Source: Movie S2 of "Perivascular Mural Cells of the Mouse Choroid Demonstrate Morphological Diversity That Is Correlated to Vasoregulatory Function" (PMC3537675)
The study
The authors use albino transgenic adult mice expressing GFP under the α-smooth muscle actin promoter to image mural cells (smooth muscle cells and pericytes) around choroidal vessels, and test how vessels respond to vasoactive and calcium-modifying agents.

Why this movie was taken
It is the endothelin-1 test on a choroidal arteriole (the paper's type 2 vessel). A living sclerochoroidal explant, flat-mounted with the retinal pigment epithelium uppermost, was kept at 32°C under flowing oxygenated Ringer's solution. Green is GFP filling the mural cells; the vessel lumen itself is not labelled. Single panel, confocal with a 40× objective; the methods describe maximum projections of z-stacks. The 10 frames cover baseline, about 15 min of 10 nM endothelin-1, then washout. 'Endothelin-1' at the top names the drug tested and is present even in the first frame, labelled 'Baseline'; the last is labelled '60 minutes Wash'. Exact frame interval and scale are not stated.

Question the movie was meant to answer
Do the mural cells and the vessel diameter change with endothelin-1, when, and what happens during washout?

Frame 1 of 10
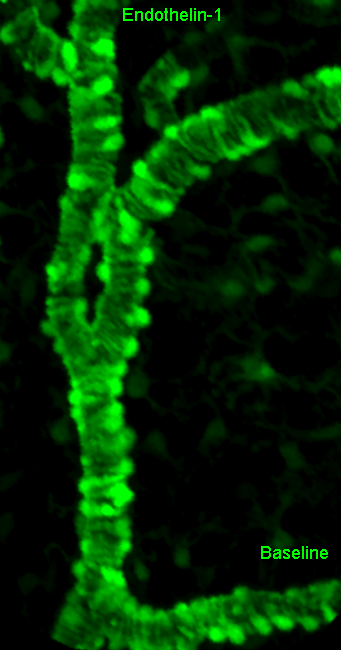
The choroidal arteriole is wrapped by a nearly continuous sleeve of smooth muscle cells that set the width of its lumen and so the blood supply to the outer retina. GFP driven by the α-smooth muscle actin promoter fills these cells. Their thin bodies appear as closely packed bands running around the vessel, and the bright knobs along the edges are probably the thicker, nucleus-containing parts bulging outward. The sleeve continues through the branch points and onto the side branches. The dim, slender-processed cells around it are probably pericytes of neighbouring small vessels, though GFP alone cannot identify them.

Because the cells encircle the vessel, their shortening should narrow it. In other arteries, endothelin-1 acts mainly through smooth muscle ETA receptors, raising calcium through Gq and phospholipase C and activating myosin, with Rho kinase helping to sustain the contraction. The experiment asks whether that happens here and whether washout reverses it.

At baseline, before the drug, the trunk and branches are broad and fairly even in calibre, with no focal pinching, consistent with low tone. One still cannot measure tone, and an excised explant lacks normal blood flow and nerve input. The lumen is unlabelled, so the sleeve's width must stand in for vessel diameter.

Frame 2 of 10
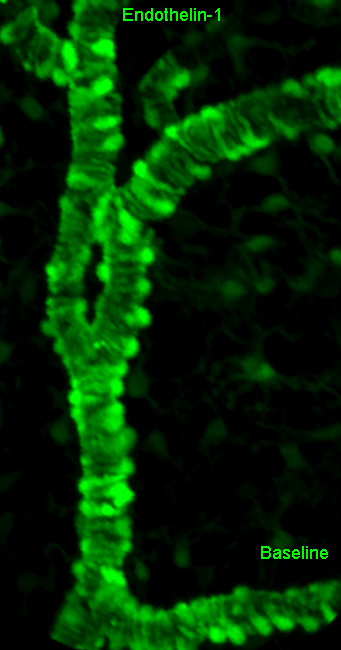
The smooth muscle sleeve holds a steady calibre through this second baseline frame. The trunk, both limbs around the small gap and the side branches stay within about 2% of their first widths on average, and nearly every cell body stays in place. Without added agonist, the cells show no spontaneous constriction or vasomotion between these two samples, although faster cycles could be missed. This gives a stable reference for the endothelin-1 response.

A few small features do change. The bright knob on the trunk's outer edge, just above where the large side branch joins, dims strongly, while muscle nearer the branch point brightens and a pair of bright specks sharpens where the limbs rejoin. The dimmed cell keeps its outline and its GFP-filled band around the vessel, so rupture with loss of soluble GFP is unlikely. A slightly different depth of sampling, or GFP moving within the cell, fits better. The wall neither narrows nor bulges there, so this is not a contraction. A narrow dark stripe across the limb away from the large branch is present in both baseline frames and is probably a thinly covered gap between neighbouring muscle cells.

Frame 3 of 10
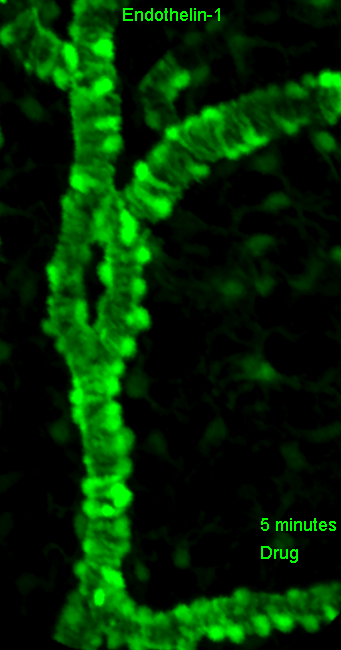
The smooth muscle sleeve is contracting along most of the arteriole: five minutes into endothelin-1, its width has fallen by about 6% on average, and by roughly a tenth in the lower trunk and the limb nearest the large branch. The upper trunk and the large branch narrow too, while the lowest side branch and the other limb change least. Both walls usually draw inward, though in part of the lower trunk one wall moves about three times as far as the other. No segment is pinched shut, and the gap between the limbs opens as the muscle beside it shortens. A dim cell beside the rejoined limbs and another below the far end of the large branch shift toward the retreating walls, while a star-shaped cell farther away stays put. The contracting wall is therefore probably tugging on attached tissue, and whole-field drift cannot explain the change.

Some muscle cells also look more compact, especially near the fork. Shortening would gather cytoplasm and its GFP around the nucleus, so this probably reflects cell shape rather than new GFP. Single knobs are weaker evidence: the trunk knob that dimmed at the last baseline is bright again, and a new one has appeared at the lower junction.

The timing fits ETA-receptor calcium release beginning to activate myosin, but this movie shows neither calcium nor receptor. Drug penetration through the explant may partly explain the modest early response.

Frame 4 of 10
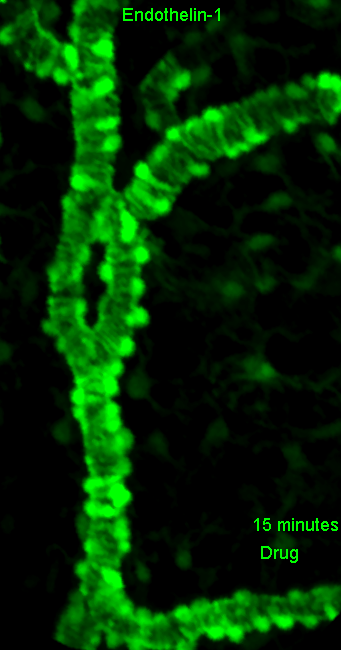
The smooth muscle sleeve keeps tightening between 5 and 15 minutes of endothelin-1, roughly doubling the early response: its width is now about 12% below baseline on average. The upper and lower trunk and the large branch all narrow further, with the far part of the large branch catching up most. The limb nearest the large branch has lost nearly a fifth of its width, the other limb only 6-8%, and the gap between them widens again. No segment closes. The muscle is therefore still developing tension, not simply holding an early contraction. In the gerbil spiral modiolar artery, 10 nM endothelin-1 raises calcium only briefly while Rho kinase sensitises myosin and keeps the vessel narrow [PMC1315339]. The same sequence could operate here, though neither step is seen.

The sleeve has also become slightly brighter overall, as expected if the same GFP is packed into a narrower wall, although small focus changes could add to this.

The dark stripe across the limb away from the large branch is as narrow as at baseline, so it is not a cell separation caused by the drug. A bright knob just above it has dimmed, for reasons GFP cannot show. The knob that appeared at the lower junction at 5 minutes has already gone while the vessel narrows further, so it was not a marker of contraction.

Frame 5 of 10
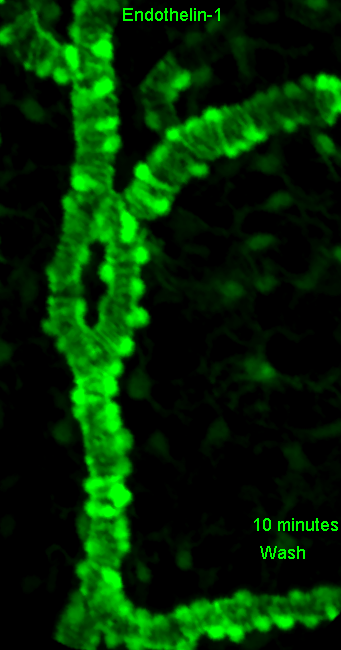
The smooth muscle sleeve has tightened a little further, not relaxed, ten minutes after endothelin-1 was withdrawn. Its width is now about 14% below baseline, compared with 12% at the end of drug exposure. The extra narrowing is clearest in the large branch and the gap between the limbs is wider still, while the upper and lower trunk change little. Individual muscle bands and edge knobs keep the same neighbours, and the star-shaped cell away from the vessel, probably a pericyte, looks unchanged. If the lumen narrowed in the same proportion, resistance would rise by roughly four-fifths, so even this modest shortening could matter for choroidal flow.

Continued tightening after washout fits endothelin-1's tenacious binding. In rat mesenteric arteries the peptide stays on its receptors after washing and contraction decays with a half-time above 20 minutes, against about half a minute for noradrenaline [PMC2879375]. Rho kinase, by restraining myosin phosphatase, could help keep the muscle shortened, and peptide trapped in the thick explant may still be reaching the cells. The movie cannot separate these possibilities, and without recovery a slow change in the tissue is not excluded.

The dark stripe across the limb away from the large branch persists as at baseline.

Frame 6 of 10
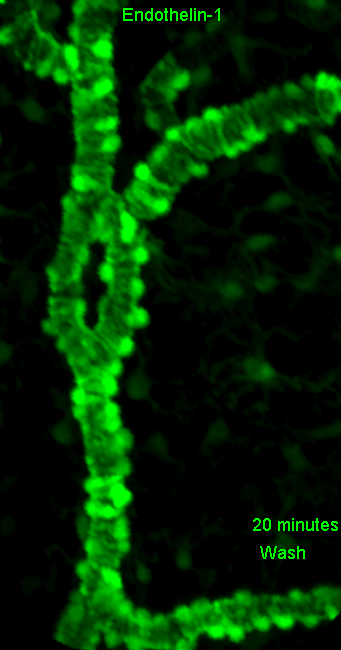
The smooth muscle sleeve shows no sign of relaxing 20 minutes into washout. The trunk, both limbs and the side branches keep their 10-minute widths, about 14% below baseline on average, and the gap between the limbs stays open. Bands and edge knobs stay beside the same neighbours. Slight changes in the position of surrounding cells and in overall brightness show that this is a new sample, so the match in calibre is real evidence that the contraction has stopped growing and is being held.

That fits slowly dissociating endothelin-1 and continued Rho kinase restraint of myosin phosphatase, though neither is visible here. In the gerbil spiral modiolar artery, 10 nM endothelin-1 also held its constriction for at least 20 minutes after removal, and Rho kinase inhibitors reversed such constrictions [PMC1315339]. A lasting tissue change remains possible until the vessel is seen to widen again.

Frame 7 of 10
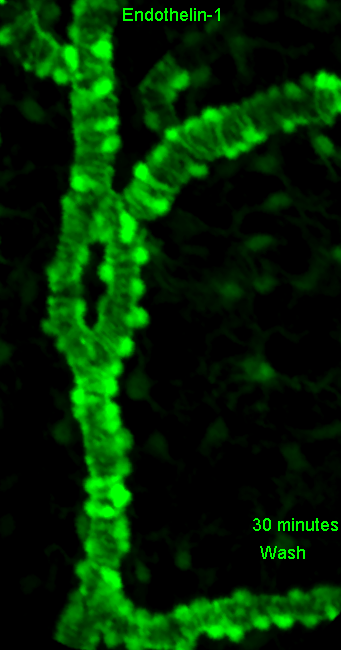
The smooth muscle sleeve is still holding its contraction 30 minutes into washout, at about 13-14% below baseline width. The trunk, both limbs and the lowest side branch show no measurable widening. The large side branch is the only hint of change: its middle part is about 2% wider than at 20 minutes, too little on its own to call relaxation. The knobs along its edges stay beside the same neighbours.

Washing has now lasted about twice as long as the drug exposure. In other arteries, endothelin-1 bound tightly to its receptors, together with Rho kinase restraint of myosin phosphatase, can outlast removal of the peptide in this way. That probably applies here, but a lasting change in the explant would look the same.

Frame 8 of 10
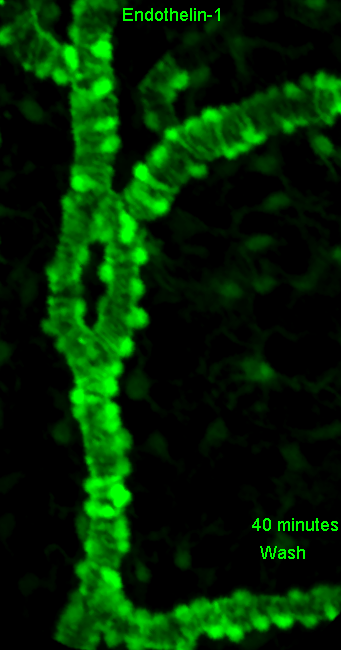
The smooth muscle sleeve holds steady between 30 and 40 minutes of washout. The trunk, both limbs and the side branches keep their 30-minute widths, about 14% below baseline, and the gap between the limbs has not narrowed again. The slight widening in the middle of the large branch persists but does not grow clearly. At the far end of that branch a pair of muscle cell bodies is dimmer although the wall there has hardly moved, so this is more likely a small focus change than cells lengthening.

The muscle is therefore neither tightening further nor clearly recovering. Any peptide simply trapped in the explant should be dwindling by now, so persistent receptor signalling or a lasting change in the muscle or surrounding matrix becomes somewhat more plausible, though tissue washout was not measured. The cells' largely unchanged GFP and shape argue against widespread rupture over this interval, but do not show that they can still relax. A vasodilator would test that directly.

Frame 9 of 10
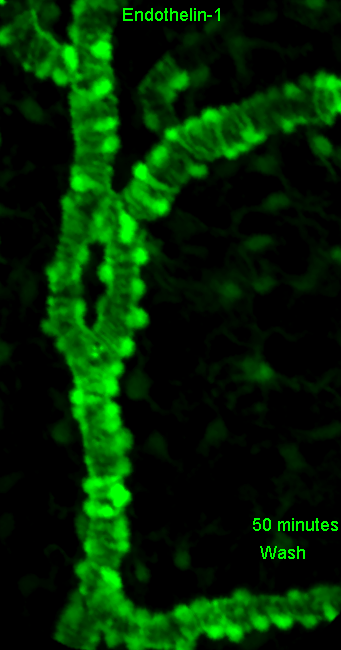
The smooth muscle sleeve remains contracted 50 minutes into washout, about 13% below baseline width, but the lower trunk now widens slightly, by about 2-3% of its baseline width, and the proximal part of the large branch follows. The upper trunk and the far part of the large branch do not widen, so this may be the start of a patchy relaxation and needs another sample to confirm it. After more than three times the drug exposure, most of the shortening persists. Very long-lived endothelin-1 signalling could explain that, as could a lasting change in the wall.

Where the limbs rejoin, a small cluster of bright specks stands out beside dark spots. Similar specks lay there at baseline and have varied since, including at 10 minutes of washout, so they are not a new sign of injury. They may be GFP-bright bits of overlapping muscle caught at slightly different depths. The wall there neither pinches nor bulges.

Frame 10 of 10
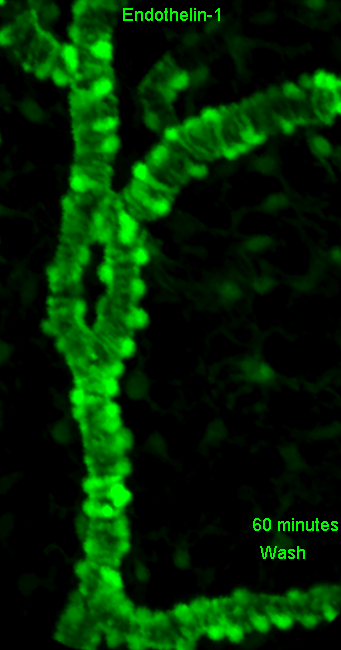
The smooth muscle sleeve ends the recording still contracted but with a small relaxation under way. After 60 minutes of washout its width is about 11% below baseline, compared with 14-15% at the tightest point, so roughly a fifth of the narrowing has been recovered. The large branch and the lower trunk have widened over the last samples and the gap between the limbs has shrunk a little, while the upper trunk has not recovered. A dim cell beside the far end of the large branch, drawn toward it during the drug, is back near its starting place, which supports a real easing of tension.

Over the whole sequence, about half of the 15-minute narrowing came by 5 minutes of endothelin-1, the rest by 15 minutes, with slight tightening into early washout and then a long hold. In other arteries, endothelin-1 that stays on its receptors and Rho kinase can sustain tone this way, so that is probably part of the explanation. Slow partial recovery argues against a wholly fixed change in the wall. Without a vehicle control or a dilator, some lasting change cannot be ruled out, and the sleeve's outer width only approximates lumen diameter.

Where the limbs rejoin, most of the bright specks have faded again, as they have before, so they say little about muscle health.

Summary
Smooth muscle cells encircle this choroidal arteriole, so their shortening should narrow its lumen and raise resistance to flow toward the outer retina. GFP shows their bodies as bands with bright knobs, but not calcium, myosin activity or the lumen. The sleeve held its calibre across the two baseline frames. By 5 minutes of endothelin-1 it had narrowed by about 6% on average, and by 15 minutes by about 12%, along the trunk, limbs and branches. It tightened slightly more in early washout, to 14-15%, then held. No segment closed. Late in washout the lower trunk and large branch widened a little, leaving the sleeve about 11% narrow at 60 minutes. In other arteries endothelin-1 stays on its receptors after washing [PMC2879375], and Rho kinase keeps muscle contracted after calcium has fallen [PMC1315339]. That probably explains the pattern here, but some lasting change in the explant could contribute.

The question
The movie answers partly. Frames 1 and 2 give a steady baseline, frame 3 shows narrowing and some more compact muscle cell bodies at 5 minutes, and frame 4 shows the narrowing roughly doubled at 15 minutes. Frames 5 and 6 show it slightly deeper after washout, frames 7 and 8 show it held, and frames 9 and 10 show a small, patchy recovery of about a fifth. The timing supports a long-lasting endothelin-1 constriction. Cause is less certain, because there is one vessel and no vehicle control, receptor blocker or dilator. A separate arteriole from this study, given a calcium chelator, widened in some segments over a similar schedule, so narrowing is not inevitable in this preparation, but that is no vehicle control. The lumen is unlabelled, so sleeve width only approximates its diameter, and changes in single knobs or specks proved unreliable.

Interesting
First, the response is uneven: the limb nearest the large branch loses about a fifth of its width while its partner loses 6-8%, and the upper trunk does not share the late recovery. Tethering to surrounding matrix or local differences in muscle could explain this. I am fairly confident of the pattern, not its cause. Labelled lumen and matrix imaged in three dimensions, with calcium imaging, would help.

Second, a faint GFP-positive body lies against the lower trunk already at baseline and becomes better exposed as the wall draws away from it. It could be a neighbouring pericyte, a nonvascular muscle cell or a dim part of the sleeve. My confidence in its identity is low; z-stacks with NG2, desmin and smooth muscle myosin staining could identify it.

Third, the dim surrounding cells show no obvious shape change while the arteriole narrows, but some beside it are carried toward the retreating wall, and one near the large branch later returns. They probably ride passively on shared matrix, and may respond less to endothelin-1 or without visible shortening. My confidence is moderate for the larger ones; receptor staining and calcium imaging during local endothelin-1 application would test this.

